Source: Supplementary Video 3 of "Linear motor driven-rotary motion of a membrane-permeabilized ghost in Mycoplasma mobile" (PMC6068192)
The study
Mycoplasma mobile is a flask-shaped bacterium that glides on solid surfaces. Its leg protein, Gli349, binds sialylated oligosaccharides on the surface. The authors permeabilize cells with detergent (0.013% Triton X-100) to make "ghosts", supply ATP from outside, and study how the ghosts move on glass.

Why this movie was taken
To test whether the leg proteins contribute to ghost movement. Free sialyllactose, a binding target for the legs, was added to the chamber at around 10 s. Single-panel phase-contrast view at room temperature, without fluorescent markers; the dark objects on the grey background are not labelled individually. The sialyllactose and ATP concentrations are not stated for this movie. The clock at lower right, cut off by the frame edge, appears to be in seconds and runs from 0 to about 39.4; the camera interval was probably 33 ms. Scale bar (white, upper left) 10 µm.

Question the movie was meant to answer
How do ghosts on the glass behave before and after free sialyllactose is added, and do all of them respond alike?

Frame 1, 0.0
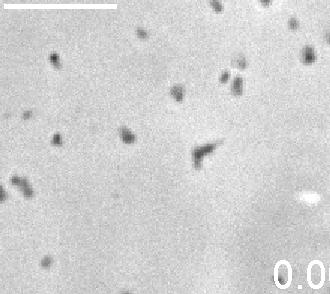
Mycoplasma mobile has no cell wall and glides on hundreds of Gli349 legs clustered around its neck. In intact cells, motors inside the cell are thought to turn ATP energy into leg strokes, passed on through the partner protein Gli521. Each leg catches a sialylated oligosaccharide on the coated glass, pulls and lets go, so the same bonds provide both anchorage and traction. In the ghosts, Triton has opened the membrane, so the cell's own ATP supply is lost and the motors depend on ATP from the chamber. Free sialyllactose will compete for the legs' binding sites. If legs hold and move the ghosts, those ghosts should slow, stop or detach; motion from drift or Brownian jiggling should not depend on it in that way.

At this moment, before the sugar arrives, about fifteen dark bodies lie scattered in the focal plane, consistent with settling or binding at the glass. Most are rounded or short and pear-shaped, about 1–1.5 µm long, while a few are longer, bent or touching. Their darkness varies, perhaps because they kept different amounts of cytoplasm, though focal height could also matter. Ghosts may therefore differ in permeabilization and working legs. One frame cannot show which are gliding, bound but idle, or merely resting.

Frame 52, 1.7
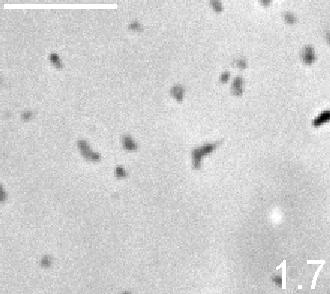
Before any sialyllactose arrives, the ghosts already behave differently, and some appear to be gliding under leg power. One small ghost travels about 6 µm along a nearly straight path in 1.7 s, roughly 3.7 µm/s, close to the speeds known for intact *M. mobile*. A longer, bent body sweeps about 10 µm around an arc, turning to keep its long axis along its path. Such sustained, differently directed travel past motionless neighbours argues against flow or Brownian motion, and fits Gli349 legs cycling on supplied ATP.

Three other ghosts spend the same work on rotation. Two isolated ones at opposite corners of the field circle steadily in loops about 0.6 µm across, at roughly 1.4 and 2.3 turns per second, and a dark pear-shaped ghost makes more than one and a half turns in the opposite sense around a slightly wider loop. Probably part of each body is tethered while its legs keep pulling. Most others stay fixed, presumably bound but with too few active motors.

A much darker rod now enters at the field edge. It may be an intact cell that kept its cytoplasm, which would make the paler bodies the permeabilized ones.

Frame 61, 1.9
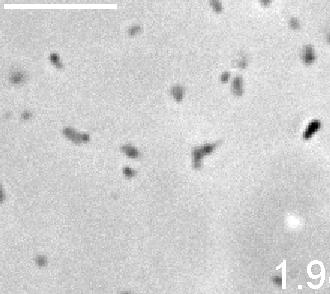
Leg-driven gliding continues before any sugar arrives, and the dark rod joins in. It advances about 1.4 µm in roughly a quarter of a second, near 5 µm/s, with its narrower end leading and its long axis swinging round with its path. *M. mobile* is known to glide tapered end first, so this supports its being an intact cell, though darkness alone cannot prove that.

The bent ghost keeps pace, about 1.6 µm along its arc, so an opened membrane need not slow the machinery if ATP reaches it. The pear-shaped ghost now leaves the loop it was circling and slides about 0.8 µm, much as its small neighbour does over the same time. Its rotation therefore looks like ordinary leg pulling held by a temporary tether that has just let go. The two corner ghosts keep tracing their small circles, while the V-shaped body and several single ghosts remain anchored.

A blurred body entering opposite the rod and the jittering bright spot wander irregularly while their focus varies. They are probably loose in the fluid, a useful contrast with the gliders' steady, axis-aligned travel.

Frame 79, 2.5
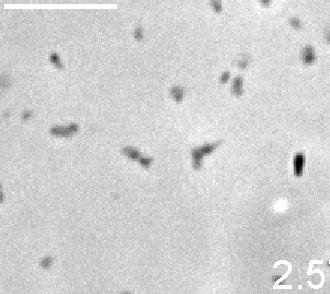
The legs keep driving some bodies along the glass before any sugar arrives, but steady speed now separates the dark rod from the bent ghost. The rod covers about 3.3 µm in roughly 0.6 s, still near 5 µm/s, curving narrow end first with its axis following its path. The bent ghost no longer keeps pace: it advances only about 1.2 µm, near 2 µm/s, while its rear swings round by about 30°. Perhaps fewer legs are pulling, or some bonds release late and drag; a brief slowing cannot distinguish these.

The small ghost travels about 1.8 µm round the pear-shaped one and ends up against its tip. Whether the two have stuck together or are only passing is unclear. Two other ghosts keep pivoting within about half a micrometre, and the upper one turns its axis markedly, which fits legs pulling around a tether. The V-shaped body and several neighbours stay anchored, so the ghosts already differ before competition for their binding sites begins.

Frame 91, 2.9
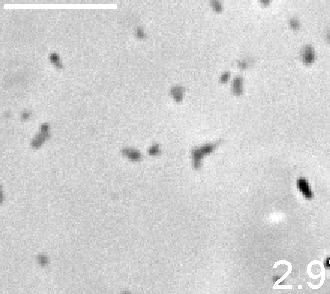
Legs are still pulling several ghosts along the glass before any sugar arrives, and the bent ghost has recovered its speed. It covers about 2.2 µm in 0.4 s, near 5.5 µm/s, matching the dark rod over the same interval, while its axis swings by roughly 45°. Its earlier slowing was therefore transient, perhaps from a few late-releasing bonds, rather than a lasting shortage of working legs or ATP.

The small ghost pulls clear of the pear-shaped one and moves on about 1.3 µm, so the two had not stuck firmly together. The pear barely shifts.

Two isolated ghosts, at opposite corners of the field, trace small loops about half a micrometre across, most or all of a turn in 0.4 s and in the same sense. Such orderly circling fits off-centre leg pulling around a tether better than Brownian jiggling. The V-shaped body stays anchored. A second very dark body, possibly another intact cell, is entering at the edge.

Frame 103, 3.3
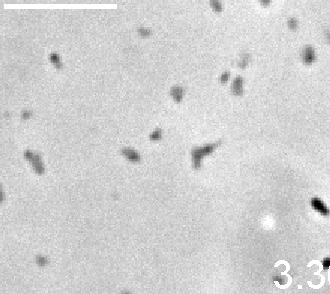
Legs are still driving both gliding and circling before the sugar arrives. The bent ghost covers about 2.4 µm in 0.4 s, near 6 µm/s, while the dark rod moves about 2.1 µm, so its recovery from the brief slowing has held. The ghost keeps turning in the same sense, its axis swinging by about 65°, as expected if legs pull harder on one side. Its narrower end trails, the reverse of the rod; it may be a tail or a second ghost in tow.

The small ghost glides another 1.3 µm away from the pear-shaped one, which stays put. The two circling ghosts each complete about one more turn, still in the same sense. Around such small loops their bodies travel at roughly 4 µm/s, close to gliding speed, so their legs probably work normally but a tether converts travel into rotation. An upper ghost swings its axis sideways, while most neighbours stay anchored. The second dark body has scarcely advanced.

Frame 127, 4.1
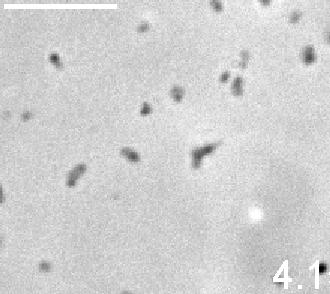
Legs keep turning ATP energy into both travel and rotation, still before the sugar arrives. The bent ghost follows an arc of about 4.4 µm in 0.8 s, near 5.5 µm/s, while its axis swings another 110° or so in the same sense, its narrow end still trailing. Its turning rate is close to that of the previous interval, so a lasting asymmetry, perhaps its bent shape or unevenly placed working legs, probably steers it better than chance sticking would.

The small ghost glides about 2.4 µm, slowly at first (near 2.5 µm/s), then faster (over 4 µm/s) as it veers aside, so its propulsion fluctuates without stopping. The two circling ghosts add roughly one and a half to two turns each, while the upper ghost pivots slowly and the V-shaped body and most neighbours stay anchored.

The dark rod glides out of the field. The second dark body only wobbles near the edge, so darkness alone does not predict gliding.

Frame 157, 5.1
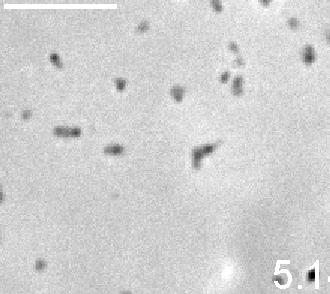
Before any sialyllactose arrives, the glass holds ghosts that switch between circling, resting and gliding on their own. The short, pear-shaped ghost, which circled at first and then came to rest, barely moves for about the first 0.4 s, then creeps and accelerates, covering about 1.5 µm overall and reaching near 4 µm/s. Its axis turns about 30° into its path, with the paler, narrower end leading. Stuck bonds probably released until the cycling legs won, although renewed motor activity could look the same. Stillness therefore need not mean broken machinery, and one stop after the sugar would not by itself prove an effect.

The bent ghost keeps near 5 µm/s around another arc, turning about 130°, its darker end trailing. The small ghost covers about 3 µm, its speed varying between roughly 2 and 5 µm/s. The corner ghosts keep circling, adding about 1.3 and 2.2 turns, and the pale two-part ghost pivots and edges forward by less than 1 µm. The V-shaped body and most others remain anchored.

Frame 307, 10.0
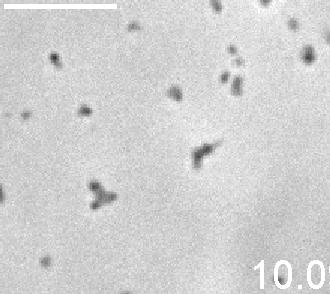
The legs keep three neighbouring ghosts gliding right up to the expected sugar addition, and all three curve in the same sense. The bent ghost makes well over a lap of a loop 5–6 µm across in 4.9 s, still near 5 µm/s, so its steering asymmetry is lasting and its ATP supply adequate. The small ghost turns along a hooked path at roughly 2–4 µm/s. The short, pear-shaped one, after its earlier burst, creeps mostly at about 1 µm/s while its axis swings along the curve.

The two corner ghosts circle the opposite way, about 9 and 12.5 turns at a steady 1.8 and 2.5 turns per second. Turning sense is thus a property of each ghost, perhaps of where its working legs or tether sit, and these rates give a baseline for judging the sugar.

The bent ghost brushes the short one near 7.3 s and the small one near 8.5 s, and they glide apart each time, so contact alone does not cause lasting adhesion. From about 9.8 s it touches the short ghost again; this three-pronged shape is therefore not yet evidence of clumping. The upper ghost keeps turning on a small circuit, while the V-shaped body stays anchored. No response to sialyllactose is visible yet.

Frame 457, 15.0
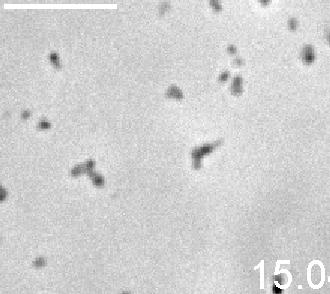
Leg-driven movement persists about 5 s past the expected sugar addition, with no general stopping. At about 11.1–11.5 s two blurred bodies sweep across the field in the same direction at nearly 50 µm/s, ten times gliding speed, so fluid is now streaming above the glass, probably as the new solution arrives. Free sialyllactose may still occupy too few binding sites to act.

The corner ghosts give the clearest reading: they add about 9 and 14.6 turns, as fast as or faster than before, so their legs are not yet inhibited. The small ghost loops tightly, then runs nearly straight for over 4 µm, accelerating from about 1 to 3 µm/s. The bent and short ghosts now look stuck together: the three-pronged pair barely moves from about 10.4 to 13.4 s, then swings round by well over 90° while advancing at up to about 2 µm/s. Opposed pulling could stall such a pair until some bonds give way, so its pause and restart need not reflect the sugar.

The upper ghost leaves its small circuit, creeping and reorienting, then moving 1.5–2 µm in the last 0.8 s up to the field edge, where its image pales. This could be early detachment, or a released tether. The V-shaped body and most neighbours stay anchored.

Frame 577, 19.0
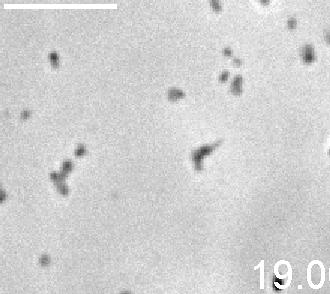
Legs still propel ghosts about 9 s after the expected sugar addition, and the fastest have sped up, so too few binding sites seem to be blocked yet to stop gliding. The joined bent and short ghosts circle through more than a full turn, accelerating from roughly 2–3 to over 4 µm/s. They keep their three-pronged shape with the dark lobe mostly trailing, so they are probably stuck together but pulling in step. Their earlier pause was thus temporary, as expected from opposed pulling rather than lasting inhibition. The corner ghosts add about nine turns each, the upper at some 2.3 turns per second, at least as fast as before the sugar.

The small ghost makes a U-turn in the same sense, covering about 11 µm at 1–4 µm/s, and passes close to the pair without visibly sticking.

One ghost may already have lost its hold. The pale body where the upper ghost reached the field edge blurs and is carried back across the field within 0.2 s, faster than any glider. It probably lifted off into the stream, though a loose body replacing one that left would look similar. Near 17.6 s another blurred body rushes the same way at 20–30 µm/s. The V-shaped body and most others stay anchored.

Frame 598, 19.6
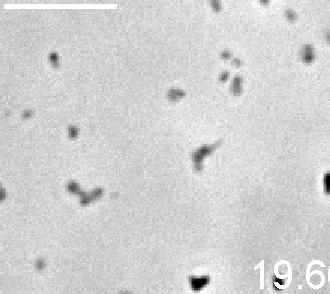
About 9.6 s after the expected sugar addition, the legs still drive ghosts at undiminished speed, so free sialyllactose has not visibly blocked enough binding sites. The joined bent and short ghosts advance about 2.6 µm in 0.6 s, near 4 µm/s, turning roughly 85° as a unit with the dark lobe trailing. The small ghost glides away from them at a steady 3 µm/s, so the two still do not stick.

The lower corner ghost completes more than one and a half turns, as fast as before. Its upper counterpart shifts about 0.7 µm early on, then holds still for longer than one of its former turns took. This could be a snagged tether or the first inhibited legs; a pause this short cannot decide.

Two very dark bodies enter from different edges at about 4–5 µm/s in different directions, far slower than the drifting bodies seen earlier, which argues against a shared flow. They may be gliding intact cells, one of them possibly a clump. The V-shaped body stays anchored.

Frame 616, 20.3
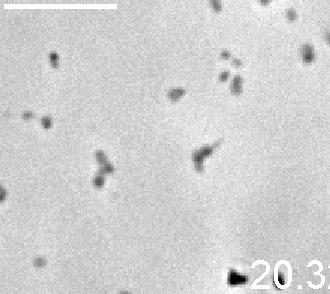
About 10.3 s after the expected sugar addition, leg cycling still shows no clear inhibition, and one suspected responder has recovered. The upper corner ghost, which had paused, traces a full loop about 0.7 µm across in about 0.6 s, lingering on the side toward the middle of the field. A brief snag of its tether therefore explains its pause better than blocked legs. The lower corner ghost makes roughly two turns, as fast as before. Both still circle in the opposite sense to the joined pair's turning.

The joined ghosts advance about 2.7 µm, near 4.5 µm/s, turning some 80–100° as one unit with the dark lobe trailing. The small ghost covers 2.5 µm at just over 4 µm/s, nearing a paler, fixed neighbour.

The very dark body at the lower edge turns until its narrow end leads at nearly 5 µm/s, supporting gliding; the dark rod leaves the field. The V-shaped body stays anchored.

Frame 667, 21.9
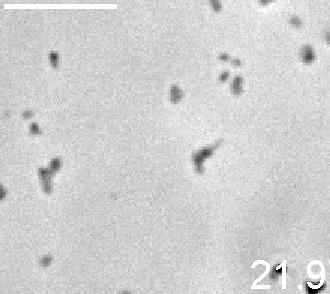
About 11.6 s after the expected sugar addition, the first rotor stops. The lower corner ghost, which has circled at two to three turns per second since the start, makes about three more turns and then halts at about 21.6 s, without slowing beforehand. It stays in one place and pose for the rest of the interval, so it is still bound to the glass but no longer driven. Free sialyllactose taking up enough of its legs could do this, while a firmer tether could not yet be excluded; the upper corner ghost keeps circling at two turns per second, so ATP has not run out for all.

Other legs still pull. The joined ghosts travel roughly 6.5 µm in 1.65 s, near 4 µm/s, turning about 165° as a unit with the dark lobe trailing, somewhat faster in the second half. The small ghost meets its paler neighbour, briefly overlaps it, makes a U-turn and pulls clear, averaging about 2.5 µm/s, while the neighbour stays put.

An isolated ghost near the cluster of four pivots about 70° without travelling, perhaps around a few bound legs. The V-shaped body stays fixed. One very dark body glides over 4 µm/s past another that scarcely moves, which again argues against flow.

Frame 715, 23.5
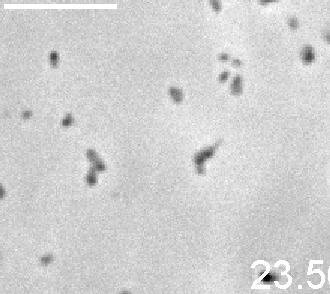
About 13.5 s after the expected sugar addition, ghosts on the same glass have parted ways: one rotor is off while gliders and the other rotor run at full speed. The lower corner ghost holds its place to within a few hundredths of a micrometre throughout, where before it swung through a circle about 0.6 µm across. It is bound but no longer turning, and this has already outlasted the upper ghost's earlier pause. In intact-cell and ghost work, machinery deprived of ATP also stays attached (PMC4937208), but the upper corner ghost here makes about four turns, so a general lack of ATP is unlikely.

The joined ghosts cover nearly 7 µm in 1.6 s, a little over 4 µm/s, slightly slower only at the start. They turn almost 200° at a steady rate with the dark lobe trailing, so the partners are still attached and pulling in step, or one is towing the other.

The small ghost moves clear of its pale, fixed neighbour at about 3 µm/s, slows to near 2, then veers sharply in the same sense as the pair and exceeds 4 µm/s. This recovery resembles its fluctuations before the sugar. The V-shaped body and other bound neighbours stay anchored.

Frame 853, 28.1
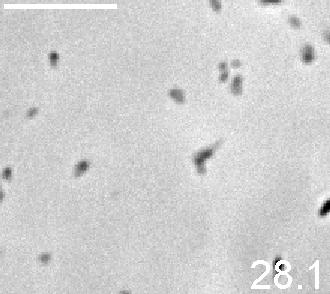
About 18 s after the expected sugar addition, the legs still move ghosts very unequally. The joined pair comes apart just after 23.5 s, so its contact held only until the bent ghost pulled free. It leaves as a straightened rod, loops more than a full turn at nearly 6 µm/s with its dark lobe trailing, and crosses the field edge near 27 s. The small ghost glides out a second earlier; one like it appears at the same edge just before 28 s.

The short ghost stays behind, creeping 1–1.5 µm while its axis turns well over 100°, mostly early, and is almost still at the end. Free sialyllactose may be occupying its legs, but it crept and paused before the sugar too. The upper corner ghost makes about ten turns, still at over two per second, while the lower one stays stopped and only settles once by about 0.3 µm near 25.5 s.

Hold on the glass is changing in small ways. A slowly creeping member of the cluster of four slips about 0.8 µm against its neighbour, and the pale ghost shifts about half a micrometre and turns. A passing body comes into focus for about a second, moves, then blurs and is swept off, a brief and failed capture. The V-shaped body stays anchored.

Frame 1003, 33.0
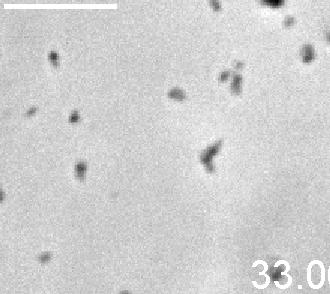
About 22 s after the expected sugar addition, leg binding fails outright in one glider, as expected if free sialyllactose is now occupying Gli349. A rod-shaped ghost, almost certainly the bent one returning, glides about 17 µm at 5 µm/s through more than a full loop, in its old sense and with its dark lobe trailing. Near 31.7 s that lobe touches the short ghost and the rod stalls. At 31.9 s it blurs, lifts away and is swept across the field, passing 20 µm/s, much faster than any glide and in the direction the loose bodies stream. It has detached at full speed, without slowing first; contact and flow may have helped to break the remaining bonds.

The responses differ. A small ghost glides in at up to nearly 4 µm/s, slows from about 31 s and is almost stopped by 32 s: it stays bound but loses propulsion, although earlier ghosts also paused. The V-shaped body, anchored until 32.1 s, abruptly shifts about half a micrometre and changes pose, and a member of the cluster of four turns at about 32.6 s. The short ghost only rotates slightly. The upper corner ghost makes about nine turns; the lower one stays stopped. The very dark body near the lower edge turns pale and blurred, through lifting, cytoplasm loss or replacement by a neighbour.

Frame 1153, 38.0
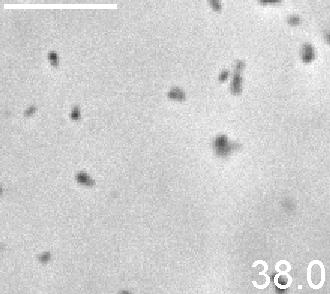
About 27 s after the expected sugar addition, the last rotor stops. The upper corner ghost circles at about two turns per second until roughly 36.7 s, pauses at one side of its loop, then creeps through about half a turn and is nearly at rest by 38 s. Like the lower one, which stopped 15 s earlier, it stays on the glass. The same treatment thus ends leg-driven rotation at very different times in two ghosts, perhaps because they differ in the number of working or bound legs.

The V-shaped body loses its firm hold. It keeps still until about 35.7 s, when a blurred body streaming past reaches it; within 0.1 s it shifts, then blurs, takes a new pose by 37.2 s and is rounded and blurred again at 38.0 s. A push from that body or the flow probably dislodged it, perhaps because sialyllactose had already loosened its bonds. Staying within about a micrometre or so, it must still be tethered.

No ghost in view now makes a sustained run, though some gliders left the field or detached. The short ghost turns slightly, then slips about 0.7 µm in one step at 37.8 s while swinging about 50°. Most neighbours stay put despite bodies streaming by at over 40 µm/s, so their attachment resists competition so far or does not depend on the sugar-binding legs.

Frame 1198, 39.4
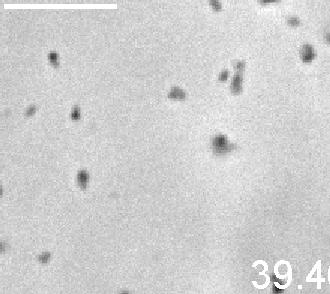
About 29 s after the expected sugar addition, no resolved ghost is gliding and neither rotor turns, but most still hold the glass. Both former circling ghosts now sit still, the lower one for about 18 s and the upper one for less than 2 s. Before the sugar neither stopped for as long as a second, so the lower one's arrest is not an ordinary pause; the upper one's is too recent to be sure. One short ghost turns steadily by another 50–60° in 1.4 s, its darker end staying almost in place. A few remaining bonds probably act as a pivot, with weak leg pulls or thermal motion turning it.

The V-shaped body stays rounded and blurred but hardly moves, so its loosening was not followed by release. Faint bodies fade in and out, probably loose in the fluid.

Over the movie, two rotors stopped 15 s apart while bound, one glider clearly detached and another stopped, so responses were unequal. This fits sialyllactose competing for Gli349, with uneven numbers of bound legs a likely cause. Earlier spontaneous pauses, flow past the glass and gliders leaving the field prevent proof from this movie alone.

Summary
*M. mobile* glides when Gli349 legs catch sialylated oligosaccharides, pull and release. In ghosts, opened membranes let added ATP drive this cycle, so the same bonds provide traction and anchorage. Before sialyllactose (0–10 s), a bent ghost glided mostly near 5 µm/s and a small one at about 2–5 µm/s, while two isolated ghosts at opposite corners circled in loops about 0.6 µm across at roughly 1.8 and 2.4 turns per second. A pear-shaped ghost circled, broke free, rested and then glided. Most others stayed bound.

After the expected addition at 10 s, rotation and gliding first continued at full speed. From about 11 s blurred bodies streamed past in one direction. The lower rotor then stopped abruptly at 21.6 s and never restarted; the upper one went on until about 36.7 s. The bent and short ghosts moved as a pair, stalled at about 10.4–13.4 s, recovered to about 4 µm/s and separated just after 23.5 s. The bent ghost, probably after leaving and returning, detached at 31.9 s and was swept away. A small ghost stopped while bound by 32 s, and the V-shaped body shifted at 32.1 s and was dislodged at 35.7 s. By 39.4 s nothing resolved glided or circled, yet most ghosts remained bound. Free sialyllactose competing for the legs probably explains the losses of movement.

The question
Before addition, ghosts circled, glided or stayed fixed (frames 0.0 and 3.3). Afterwards they did not respond alike. Both rotors stopped while attached, one about 11.6 s and the other about 27 s after the sugar (21.9 and 38.0); one glider detached, another stopped while bound, and many ghosts stayed in place (28.1–39.4). The movie answers well that rotation ends and that responses are unequal, and it fits a leg contribution. The upper rotor running on for 15 s after the lower one stopped argues against a general loss of ATP. In other work, free sialyllactose prevents cells and isolated gliding heads from binding such glass (PMC4937208, PMC6935860). Delays, spontaneous pauses, flow that can push loosened bodies, and only two lasting rotors keep the cause from being proved here. Ghosts fixed throughout reveal nothing about propulsion, only that their attachment resisted this treatment.

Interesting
First, the lower rotor stopped without slowing. If sugar blocked legs one by one, a gradual decline might be expected; perhaps a few legs suffice for full speed until the last is lost, or the tether suddenly seized. I am confident of the abrupt stop, not of its cause; graded sialyllactose and washout, filmed faster, could test it.

Second, the same leg activity seems to give gliding or rotation. The circling bodies moved at about 3–4 µm/s, near gliding speed, and the pear-shaped ghost passed from circling to gliding. Turning sense differed between ghosts, so it is probably set by where legs and tether lie. Labelling Gli349 could locate the pivot.

Third, propulsion and anchorage failed separately: rotors and a small ghost stopped while bound, but the bent ghost detached while gliding at full speed. Stopped ghosts may be held by attachments that do not use sialic acid, whereas a free glider has only its legs. This is tentative; a non-binding sugar control, gentle flow and Gli349 binding mutants could test it.

